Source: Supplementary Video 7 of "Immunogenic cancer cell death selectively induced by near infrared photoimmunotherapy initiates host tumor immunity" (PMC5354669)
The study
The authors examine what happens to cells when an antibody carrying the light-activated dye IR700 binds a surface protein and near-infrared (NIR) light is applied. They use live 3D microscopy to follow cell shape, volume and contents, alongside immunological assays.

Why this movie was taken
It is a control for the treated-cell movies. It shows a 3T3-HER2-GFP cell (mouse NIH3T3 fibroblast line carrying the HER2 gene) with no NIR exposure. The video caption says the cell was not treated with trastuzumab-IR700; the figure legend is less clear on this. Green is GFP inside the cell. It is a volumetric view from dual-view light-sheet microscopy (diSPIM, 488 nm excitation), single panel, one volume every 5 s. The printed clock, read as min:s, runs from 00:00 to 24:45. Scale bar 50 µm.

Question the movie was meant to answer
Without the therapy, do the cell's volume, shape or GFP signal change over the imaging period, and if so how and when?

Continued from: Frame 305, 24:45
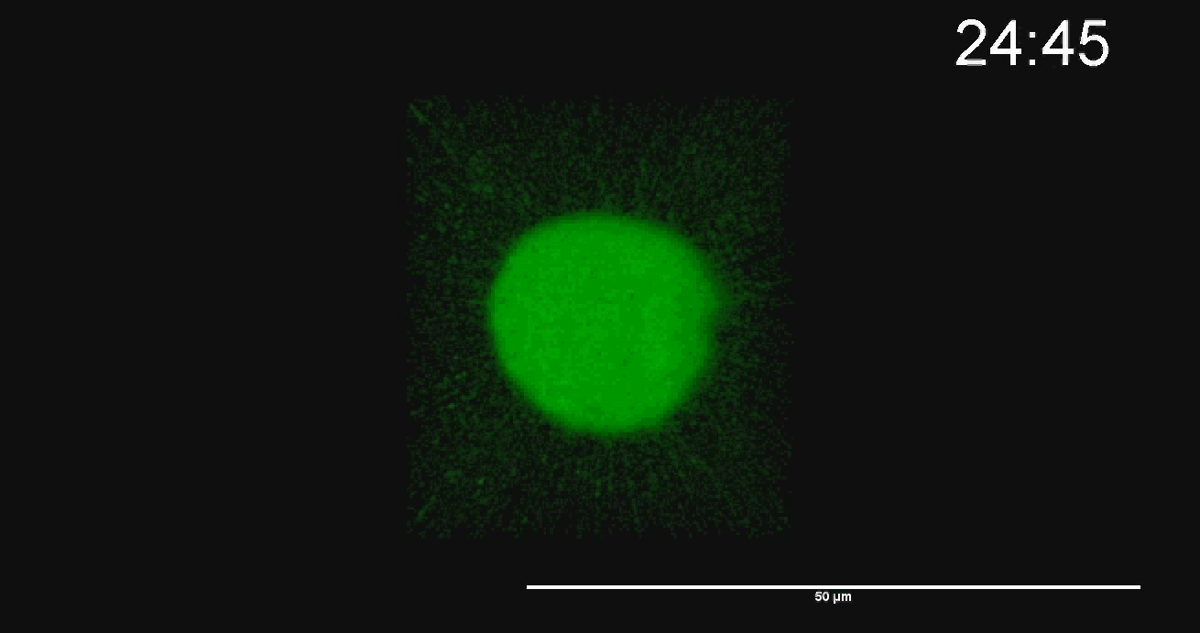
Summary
A healthy cell offsets the osmotic pull of its trapped proteins with ion pumps, and its membrane retains GFP. If that barrier fails, water usually enters and the cell swells; larger breaches let GFP out.

This rounded fibroblast, about 19 µm across at 00:00, did neither by 24:45. It jumped about 1.3 µm toward its tapered point by 00:05, probably passively. No spreading, division or obvious blebbing followed.

The cell was not perfectly unchanged. Its projected outline shrank steadily by about 6–7% up to about 13:30, then stayed flat. Each step was near 1% or less, so it is easy to miss from one moment to the next. Width fell from about 20.2 to 19.2 µm and height from 18.9 to 18.4 µm. The cell also crept back about 1.5 µm away from its point, reversing the early jump. It moved about half a micrometre to one side between about 13:30 and 16:30, then returned by 20:30. GFP flattened about every two minutes, from video encoding.

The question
Without NIR light, this cell showed no swelling, rupture, GFP cloud or obvious GFP loss: compare 00:05, 13:25 and 24:45. Its interior GFP brightness stayed within about 2%. In the paper's treated cells these readouts do move. In one, the projected area grew by about 60% over 25 minutes while GFP dimmed; in another, the cell blebbed, swelled and lost much of its GFP signal within about 8 minutes. The contrast is therefore clear.

The movie answers the volume question only partly. The outline changed slightly, but downward. If that shrinkage were equal in all directions it would mean about a tenth less volume, but it was uneven, with the point's flank and the lower far side drawing in most, so one view cannot turn it into volume. Modest bleaching could also be hidden. This is one cell, and whether it carried trastuzumab-IR700 is unclear, so the movie cannot separate the effects of conjugate and light.

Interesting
1. The outline shrank for about 13 minutes, then levelled off. Mild water loss, rolling of a slightly oval cell, settling in depth or cortical tightening could do this. Water loss alone should have concentrated GFP, yet brightness barely changed. High confidence in the shrinkage, low in its cause. Test: segment the raw 3D volumes, follow fiducial beads, and vary osmolarity.

2. The tapered point thinned more than it shortened. Its brighter part stood about 1.2 µm clear of the flank at the start and about 0.35 µm at 24:45, while its faintest tip kept its reach. The cell may be slowly absorbing a retraction remnant through its actin cortex; slight rotation could look the same. Moderate confidence in the thinning, low in the cause. Test: label F-actin and membrane, measure the point in 3D, and inhibit myosin II.

3. A marginally brighter GFP band near the point's flank, beside a dimmer middle, recurred in detailed volumes (13:25, 24:45). It could reflect thickness or a GFP-poor organelle. Moderate confidence that it recurs, low in its identity. Test: take single optical sections with DNA and organelle dyes, and calculate the ratio of GFP to a volume dye.

